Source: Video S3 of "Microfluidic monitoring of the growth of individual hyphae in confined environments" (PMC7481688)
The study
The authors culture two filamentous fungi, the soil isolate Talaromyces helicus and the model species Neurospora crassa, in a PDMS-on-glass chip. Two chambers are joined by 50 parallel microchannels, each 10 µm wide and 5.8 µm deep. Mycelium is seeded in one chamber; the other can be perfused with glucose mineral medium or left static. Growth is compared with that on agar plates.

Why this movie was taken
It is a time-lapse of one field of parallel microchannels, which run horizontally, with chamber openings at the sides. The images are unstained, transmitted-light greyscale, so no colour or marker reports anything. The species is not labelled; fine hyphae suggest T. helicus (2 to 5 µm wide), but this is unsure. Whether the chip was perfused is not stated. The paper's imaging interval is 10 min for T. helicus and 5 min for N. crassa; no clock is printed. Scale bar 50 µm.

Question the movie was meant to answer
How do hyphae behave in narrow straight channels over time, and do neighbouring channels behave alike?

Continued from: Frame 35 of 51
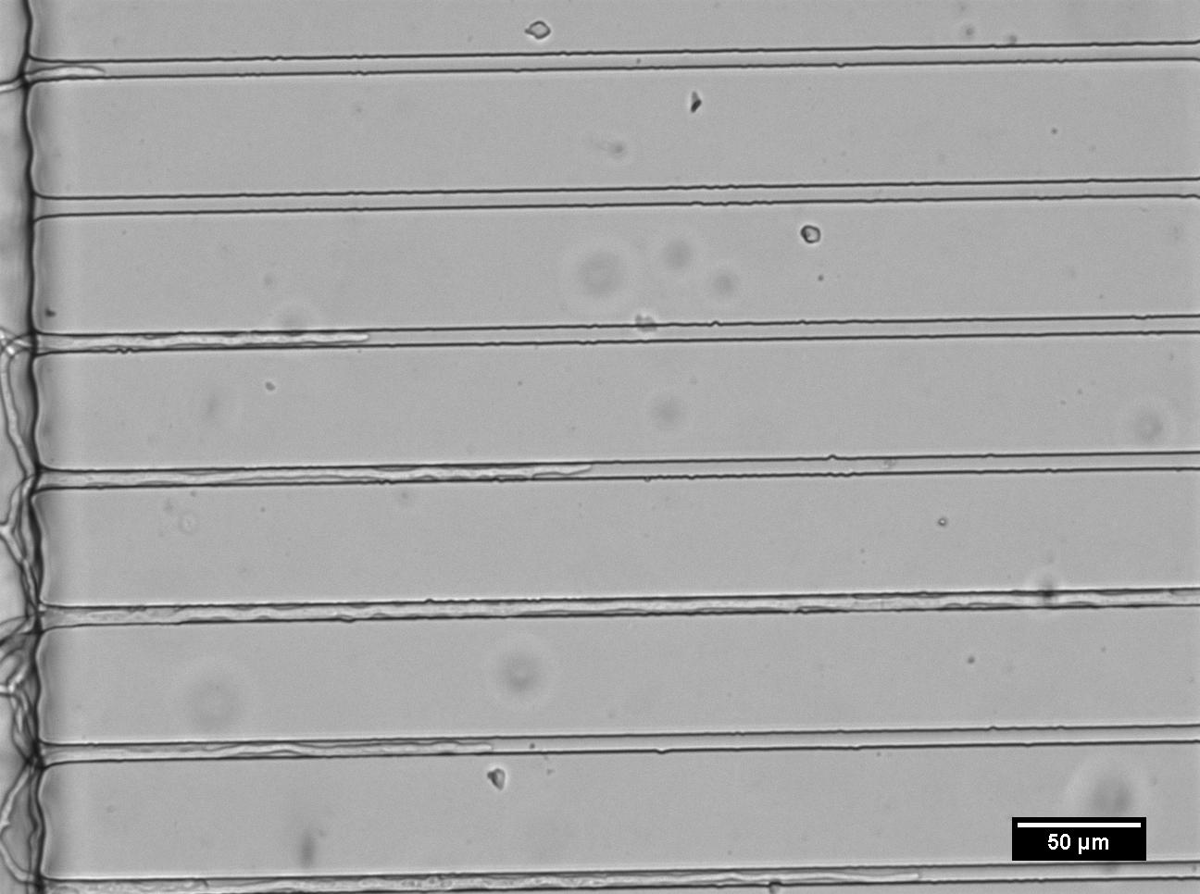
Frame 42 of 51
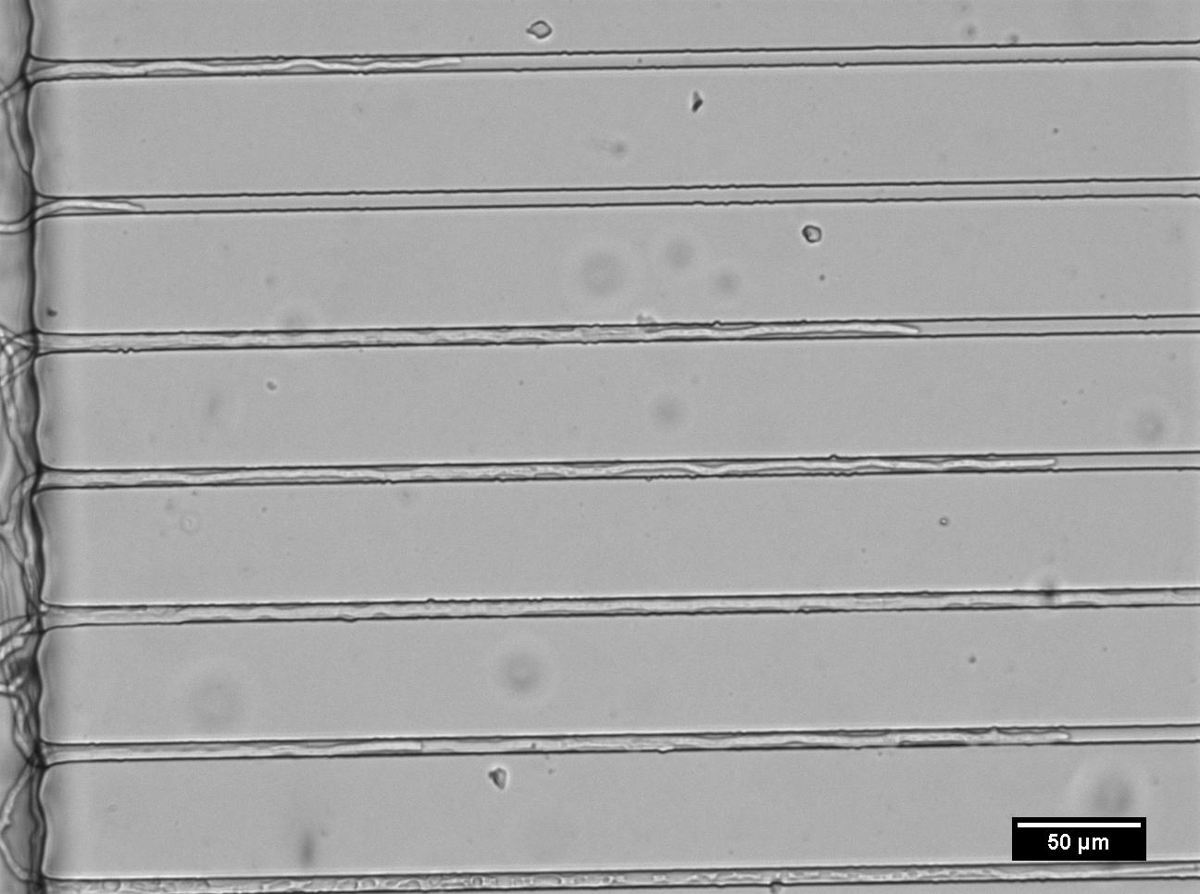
The fungus now occupies all seven channels, and some followers have reached the leader's pace. A hypha from the open chamber enters the last empty passage by frame 38, but its gains shrink from about 14 to 5 µm per frame. The topmost hypha manages about 20, while those in the third and sixth channels reach 29 to 39; the sixth speeds up as it lengthens, while the fourth eases from about 30 to 25.

My earlier suggestion that followers are slow through sharing supply therefore needs softening: speed changes within one hypha in unchanged geometry. Probably a young tip accelerates as more cytoplasm behind it feeds vesicles forward; in *Trichoderma*, the second and third cells are crucial for tip extension (PMC12069525). Local nutrients could also contribute.

In the sixth channel, a fixed cross-line far behind the tip, sharpest at frames 41 and 42, is probably a septum; a similar one shows briefly in the fourth at frames 37 and 38. In ascomycetes, septal pores usually still let cytoplasm through, and these tips keep going. In the lowest hypha the rounded bodies appeared while its tip was still growing in view and have since enlarged to nearly fill the tube, as vacuoles do in ageing compartments. No side branch is clear inside the channels.

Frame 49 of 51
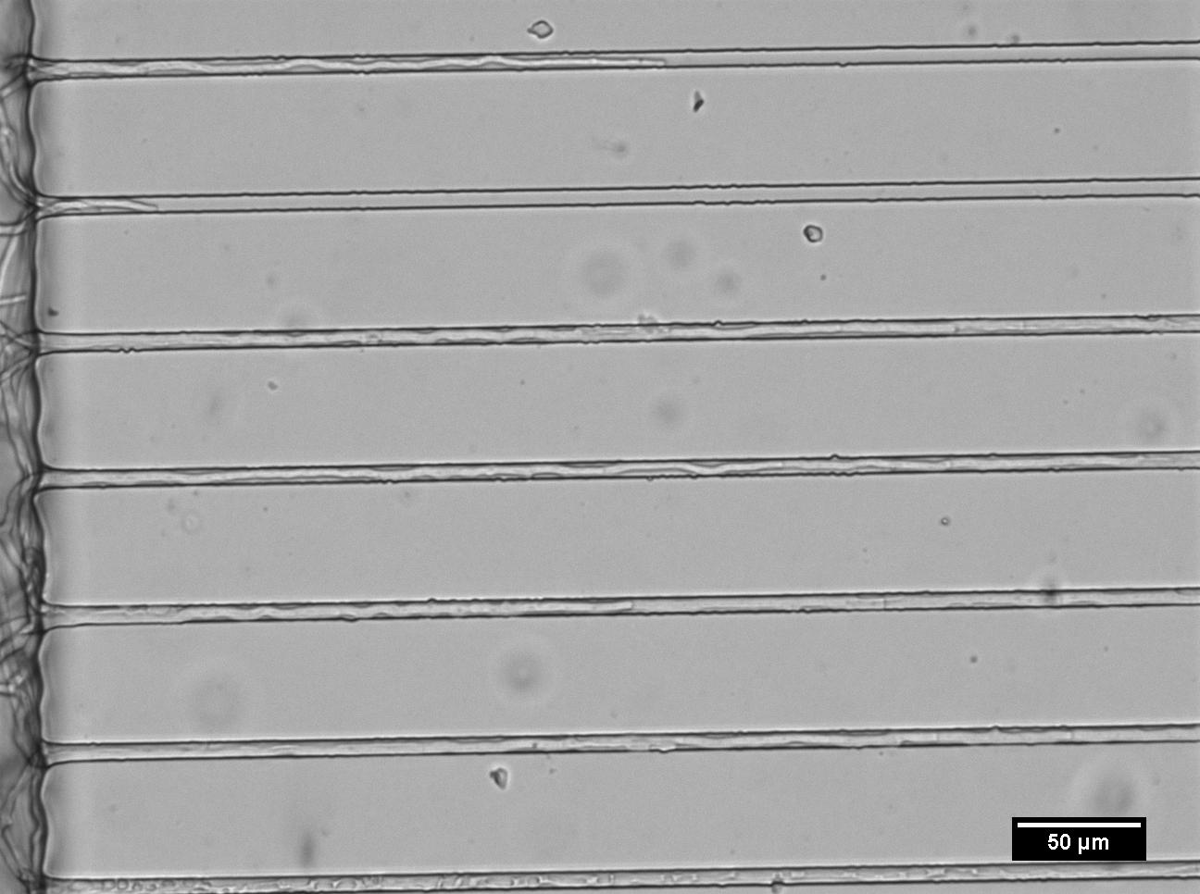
Growth in the channels is now splitting: established hyphae run on while the two latest entrants falter. The sixth-channel tip leaves the view by frame 44 at nearly 40 µm per frame, the fourth just after at about 27, and the third by frame 46 at 32 to 36. The topmost hypha slows steadily from about 20 to 8 or 9 µm per frame, and its neighbour below gains only about 5 µm before stopping by frame 45.

My idea that young tips speed up as they lengthen therefore does not hold generally. These two tips are probably short of vesicles or turgor, perhaps because the colony feeds other branches; nutrient depletion is possible too. In the neighbour's channel a rival arrives: a tube branching near the topmost mouth follows the wall, squeezes in at frame 44 and creeps along beneath the stalled hypha. The first tip was already slowing, so crowding did not start its decline but could finish it. Open channel lies ahead of both tips.

The sixth channel's cross-line fades but stays in place, and another stands out in the leader's old tube from frame 47, supporting septa. Cytoplasm looks different on the two sides, perhaps because a pore is narrowed or closed. The lowest hypha's large rounded bodies keep shifting and stop at one fixed place, probably another septum.

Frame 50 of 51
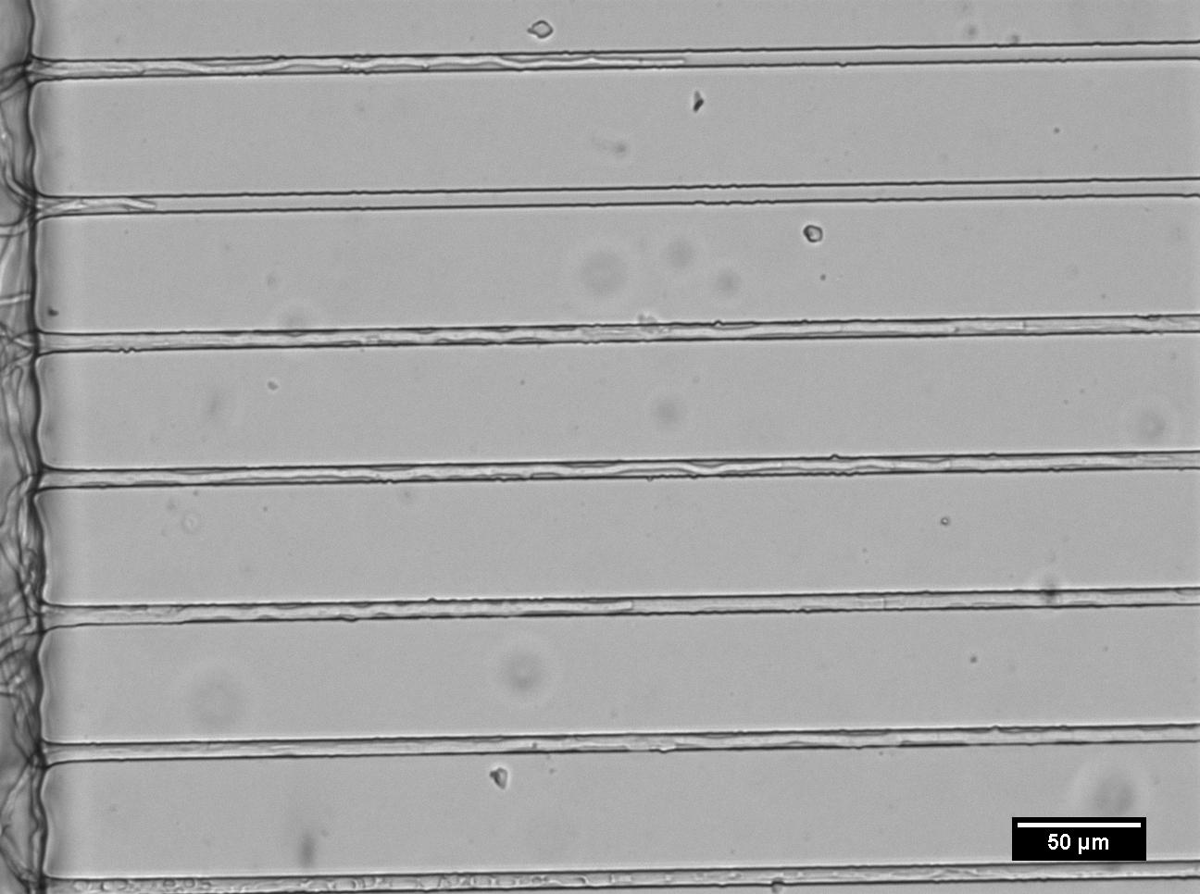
The two late entrants stay out of step with their neighbours. The topmost hypha still extends, but gains only about 7 to 8 µm, or under 1 µm/min at 10-min intervals. Behind its tip the tube has changed: two bright knobs now sit on its lower side, about 105 and 140 µm back, pressed against the channel wall, and the tube between them is lifted off that wall. They are probably side branches starting, the first clear candidates inside a channel. A slowing tip may leave vesicles to build new apices further back, though a tube buckling under a push from the mouth would also shift its bends.

The stopped tip in the next channel down stays intact, without swelling or bursting, so rupture is unlikely. The second hypha beneath it gains about 12 µm and pushes it slightly aside, so this passage still admits growth and the first hypha's failure is its own, probably weak delivery of vesicles or turgor to that apex. The images cannot show either supply.

In the leader's old tube the cross-line holds its position. The rounded bodies in the lowest hypha are rearranged again, which suggests vacuoles moving or remodelling in living cytoplasm.

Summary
A filamentous fungus colonised seven identical channels by extending hyphae at their tips. Vesicles carry wall material to each apex, turgor pushes it forward, and the wall behind sets lengthwise while the tubes still widen somewhat. The species stays open, but the leader's pace fits *Neurospora* in other chips (PMC8092280) better than *T. helicus*. Times assume 10 min per frame; 5 min would halve the times and double the speeds per minute.

Until frame 14 (about 2 h 10 min) no hypha was visible. The leader entered from the left chamber around frame 16 (2.5 h), advanced roughly 3 to 4 µm/min and left the view near frame 29. A second hypha was in the lowest channel by frame 20. From frames 22 to 31, hyphae meeting the chamber wall forked, and tubes followed it into neighbouring channels. Hyphae from the open chamber reached the topmost channel at frames 34 to 35 and the last empty one by frame 38 (6 h 10 min). By frame 50 (8 h 10 min), the topmost tip had slowed below 1 µm/min and its neighbour had been stalled since about frame 45, with a second hypha growing in beside it; the other five had left the view.

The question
The movie answers it partly. Hyphae that enter run along the channel without visibly turning back, weaving between the walls, and confinement alone does not stop them (frames 16 to 29). Side branching inside is rare: the only clear candidates are two knobs on the topmost hypha at frame 50. Fixed cross-lines in several tubes, including the leader's from frame 47, are probably septa.

Neighbours share this guided path but not its timing or pace. Entries span frames 16 to 38, and speeds range from 31 to 44 µm per frame in the leader to none (frames 21, 28, 45). Some fluctuations are shared: four hyphae all gained little between frames 33 and 34. These hyphae share a colony and some share a parent, so they are not independent replicates. The uncertain species and flow, and one field without an open control, limit causal claims. The channels measure about 7 µm by the scale bar rather than the nominal 10, so absolute sizes and speeds are uncertain too.

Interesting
First, forks appeared soon after hyphae met the chamber wall (frames 22 to 28). In *Neurospora*, head-on contact dissolves the Spitzenkörper and splits the tip (PMC6613077), and that may happen here. I am fairly sure of the association but not the cause. Branch timing could be compared with and without obstacles while imaging a Spitzenkörper dye such as FM4-64.

Second, the two latest entrants slowed or stalled with open channel ahead (frames 38 to 50), one before a second hypha joined it and the other before knobs appeared behind its tip. The colony may ration cytoplasm among tips, or local nutrients may run short. The slowdown is clear, but its cause is a guess. Fresh medium perfused at constant pressure should rescue starved tips; cutting competing branches would test rationing, with wounding controls.

Third, only the lowest hypha became conspicuously filled with rounded bodies, plain from about frame 33 while its tip was still advancing, then enlarging and rearranging to frame 50. This could be ageing-related vacuolation or stress. I am fairly sure of the texture and less sure of its identity. A vacuolar dye such as carboxy-DFFDA, with a viability stain, could separate these, compared across hyphae of known age.

